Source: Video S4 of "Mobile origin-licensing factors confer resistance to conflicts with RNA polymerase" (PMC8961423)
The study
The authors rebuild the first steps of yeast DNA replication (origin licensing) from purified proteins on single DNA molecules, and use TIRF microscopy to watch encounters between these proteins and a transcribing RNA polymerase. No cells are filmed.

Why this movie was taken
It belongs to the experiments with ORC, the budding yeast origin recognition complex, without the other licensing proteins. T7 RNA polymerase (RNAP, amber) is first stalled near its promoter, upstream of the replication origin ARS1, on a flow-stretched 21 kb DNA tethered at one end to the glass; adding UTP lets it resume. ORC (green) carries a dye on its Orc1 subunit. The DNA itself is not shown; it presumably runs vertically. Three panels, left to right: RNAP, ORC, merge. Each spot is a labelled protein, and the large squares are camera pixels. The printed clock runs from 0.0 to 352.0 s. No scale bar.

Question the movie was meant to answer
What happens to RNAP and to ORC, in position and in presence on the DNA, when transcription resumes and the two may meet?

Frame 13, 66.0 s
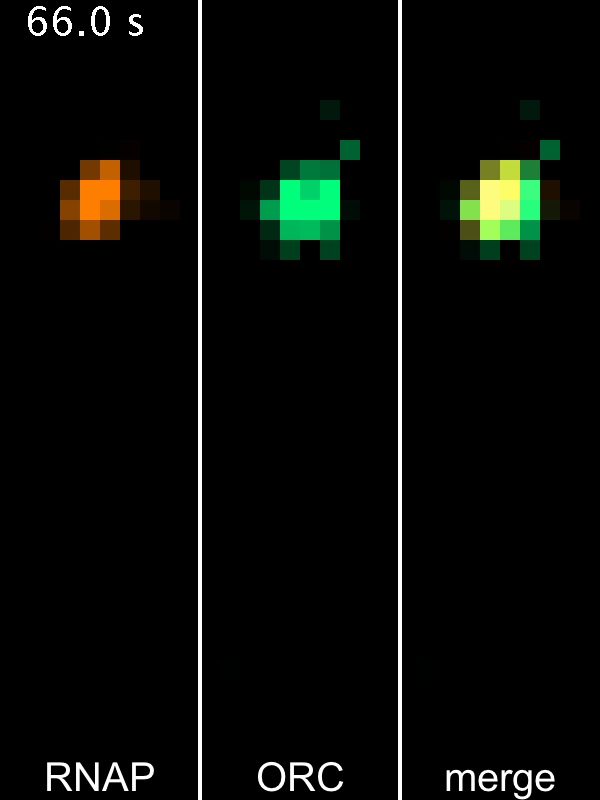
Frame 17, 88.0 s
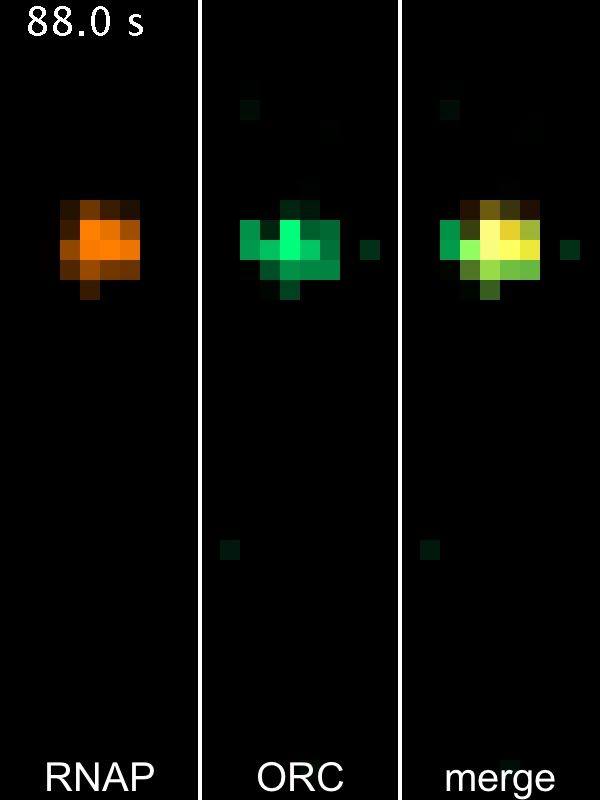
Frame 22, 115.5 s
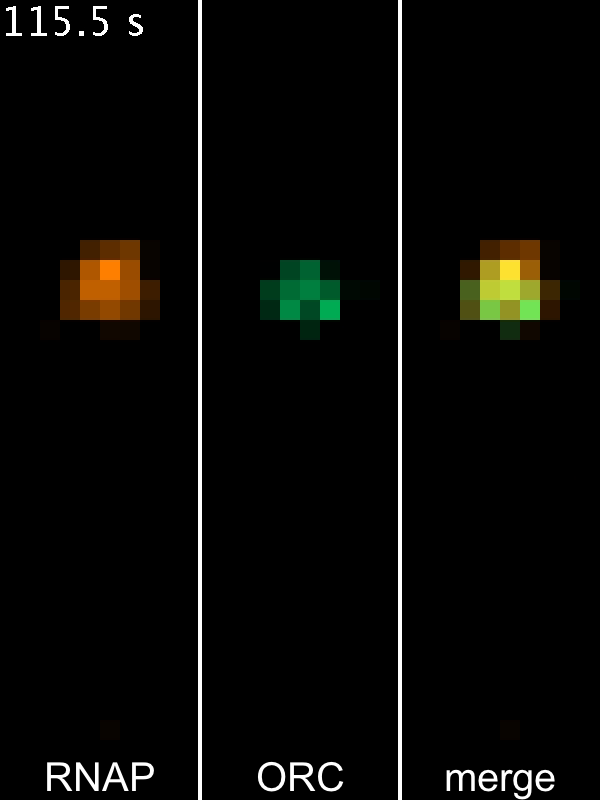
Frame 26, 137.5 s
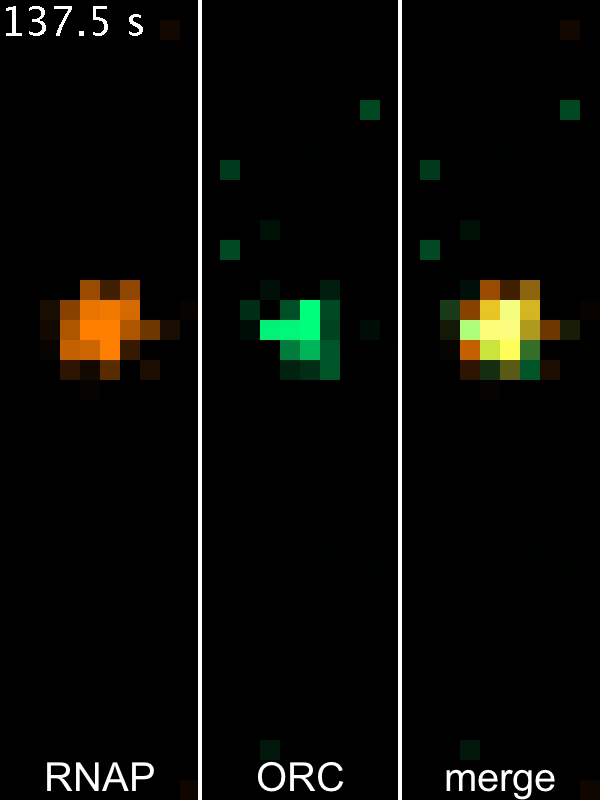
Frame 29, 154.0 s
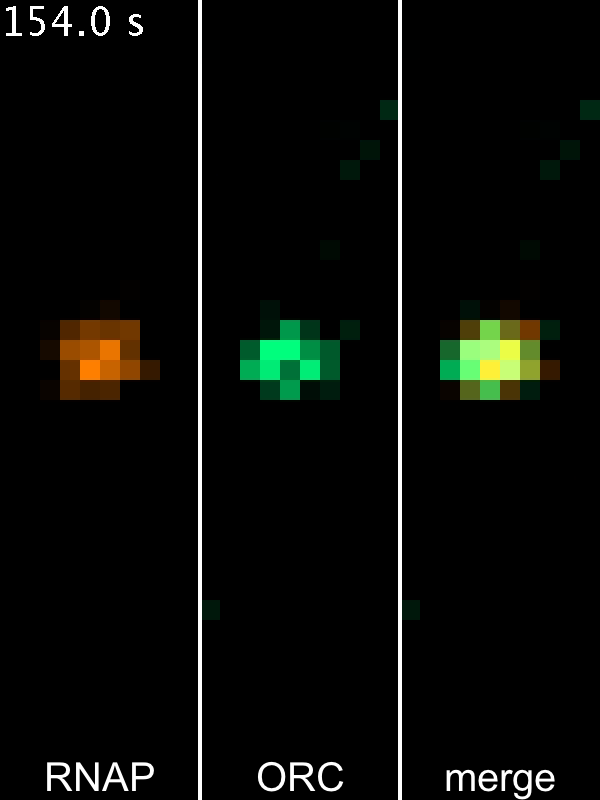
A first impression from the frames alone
RNAP carries origin-bound ORC along the DNA for about 280 s without bypass or ejection. Seen: ORC holds its place while RNAP closes the gap. After about 55 s both signals travel one way for some twenty-seven camera pixels, with centres usually within half a pixel along the DNA. No stable ORC signal stays at the origin. Known: ORC binds ARS DNA in a sequence-preferring way and partly encircles the duplex. Inference: RNAP breaks the specific contacts and converts ORC into a mobile ring that it pushes. If that ORC can still recruit Mcm2-7, transcription could relocate licensing away from the origin instead of erasing it. ORC's stillness during RNAP's first advance argues against DNA drift as the cause.

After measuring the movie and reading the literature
Transcribing RNA polymerase pushes ORC along DNA
In the one molecule filmed, a transcribing RNA polymerase runs into a protein complex (ORC) sitting at a yeast replication start site and moves it, by our scaling, about 16,000 base pairs along the DNA; this is real, but it is exactly what the source paper reports this movie to show.

What happens. In the one molecule filmed, RNA polymerase and ORC begin as two still spots, ORC about 2.3 camera pixels downstream. The polymerase starts moving at about 30 s. ORC stays until about 54 s, when the polymerase reaches it, then moves at the polymerase's speed. From frame 12 to 60 the slopes are 0.0920 and 0.0929 px/s; 39 of 51 joint frames have centres within half a pixel along the DNA. No green is left visible at the original ORC site. ORC disappears at frame 63 and the dimmed polymerase at frame 65. The first reader's description holds.

Is it an artefact? Not tested in the movie: stained DNA, a fixed mark, a no-UTP control and channel registration. What can be tested argues against artefact. Light leak fails because the spots start apart, the polymerase is later seen without green, and in Video S5 the moving polymerase gives no green above background. Drift fails because ORC is still while the polymerase advances, and the authors drift-correct using stuck molecules. Video S5 is the natural contrast: ORC stays put while the polymerase passes. Buffer flow opposes transcription (Fig 5F).

What it means. Movement driven by the polymerase is close to certain; pushing rather than carrying is likely but not separated here. The lead is below a pixel, ORC is the upstream spot in 4 of 51 frames, and sideways positions do not correlate. If the travel equals the paper's 16.3 kb, the speed is about 56 nt/s, in line with the published 58.1 nt/s. The 'mobile ring' wording is not supported: the authors state that ORC is not topologically bound.

Is it new? No. This movie is the paper's own illustration, legend 'RNAP can push ORC to distant sites'. Fig 5G is the matching kymograph; Fig 5I gives 47.2% push, 21.5% bypass and 15.5% ORC ejection among 265 collisions, so 'without bypass or ejection' is true of this molecule only. Fig S5K plots distances. The idea that moved ORC might license elsewhere was followed up: 87% of displaced ORC falls off at a terminator, too little was relocated for a loading test, and OCCM carried licensing to a second origin. Scoring many molecules against stained DNA and adding loading factors after encounters are both already in the paper.

Elsewhere, ORC sliding is known (PMC7998030), as is T7 polymerase moving cohesin (PMC5167347). Real, correctly seen, and already in its source.

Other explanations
1. RNAP light leaking into the ORC channel (<1%). Against: the ORC spot is separate and still while RNAP moves. In Video S5 green at the moving RNAP is 2.69 versus 2.73 background, n=37 frames (clipped display limits sensitivity). RNAP is visible without green in frames 63-64.
2. Stage drift or DNA moving as a whole (<1%). Against: ORC is static while RNAP advances; the rate matches transcription; the authors drift-correct all channels and check colocalisation with stained DNA. In Video S5 ORC has slope 0.0001 px/s while RNAP runs at 0.094 px/s.
3. ORC sticks to RNAP and is carried rather than pushed (about 5-10%). For: a sub-pixel lead cannot order the two, and ORC goes within about 11 s of RNAP at the end. Against: ORC starts downstream, and in Fig S6F an ORC stays on the DNA after RNAP leaves, though only about 3% do so.
4. The original ORC leaves and a new one joins RNAP (<2%). Against: no gap, and free protein was washed out before imaging.
5. ORC slides freely and RNAP only blocks its return: a possible microscopic form of pushing, not separable here. Yeast ORC is known to diffuse on DNA (PMC7998030).

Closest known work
Nearest: PMC8961423 (source, opened): the same event, counted and plotted; nothing is left as new.
PMC7998030 (opened at selected passages): yeast ORC diffuses on DNA and is halted at origins; same mobility, but the passages read test no transcription encounter.
PMC5167347 (opened at selected passages): T7 RNAP moves cohesin several kb on single DNAs, push versus pull unresolved; same kind of event, different protein.
PMC10593741 (abstract only): ORC mobility on a chromatinised origin; no RNAP mentioned in the part shown.
Gros et al. 2015, on MCM DH displacement by RNAP, is known here only through the source paper's citations; not opened.

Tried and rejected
Contact pause: none resolved.
ORC signal left at the origin: none above the clipped display level.
Late speed-up in frames 60-61: Video S5's RNAP, with no ORC in front, also takes large steps there (31.57, 32.77, 34.08 in frames 59-61), so ORC is not needed for it; uneven DNA stretching near the tether is a possible cause, untested.
ORC vanishing before RNAP: RNAP dims to about a third at the same frame, and both lie at the end of travel and of the visible field. Leaving the DNA end, bleaching and blinking cannot be told apart.
Growing ORC lead: 0.0043±0.0023 px/frame, under 2 standard errors; not taken as real.
Measurement that does not support tight coupling: perpendicular positions are uncorrelated (r=-0.01). Channels are imaged sequentially, which could explain it, but it gives no support either. ORC x variance of 0.094 px² is below the reported mean for pushed and bypassed ORC (0.156 px²) but above stuck ORC (0.015 px²) and inside the pushed distribution (Fig 5L).
Tracker limits: the Video S5 track lost RNAP at frame 13 and gave a spurious point at frame 81; the slopes used frames 13-59.

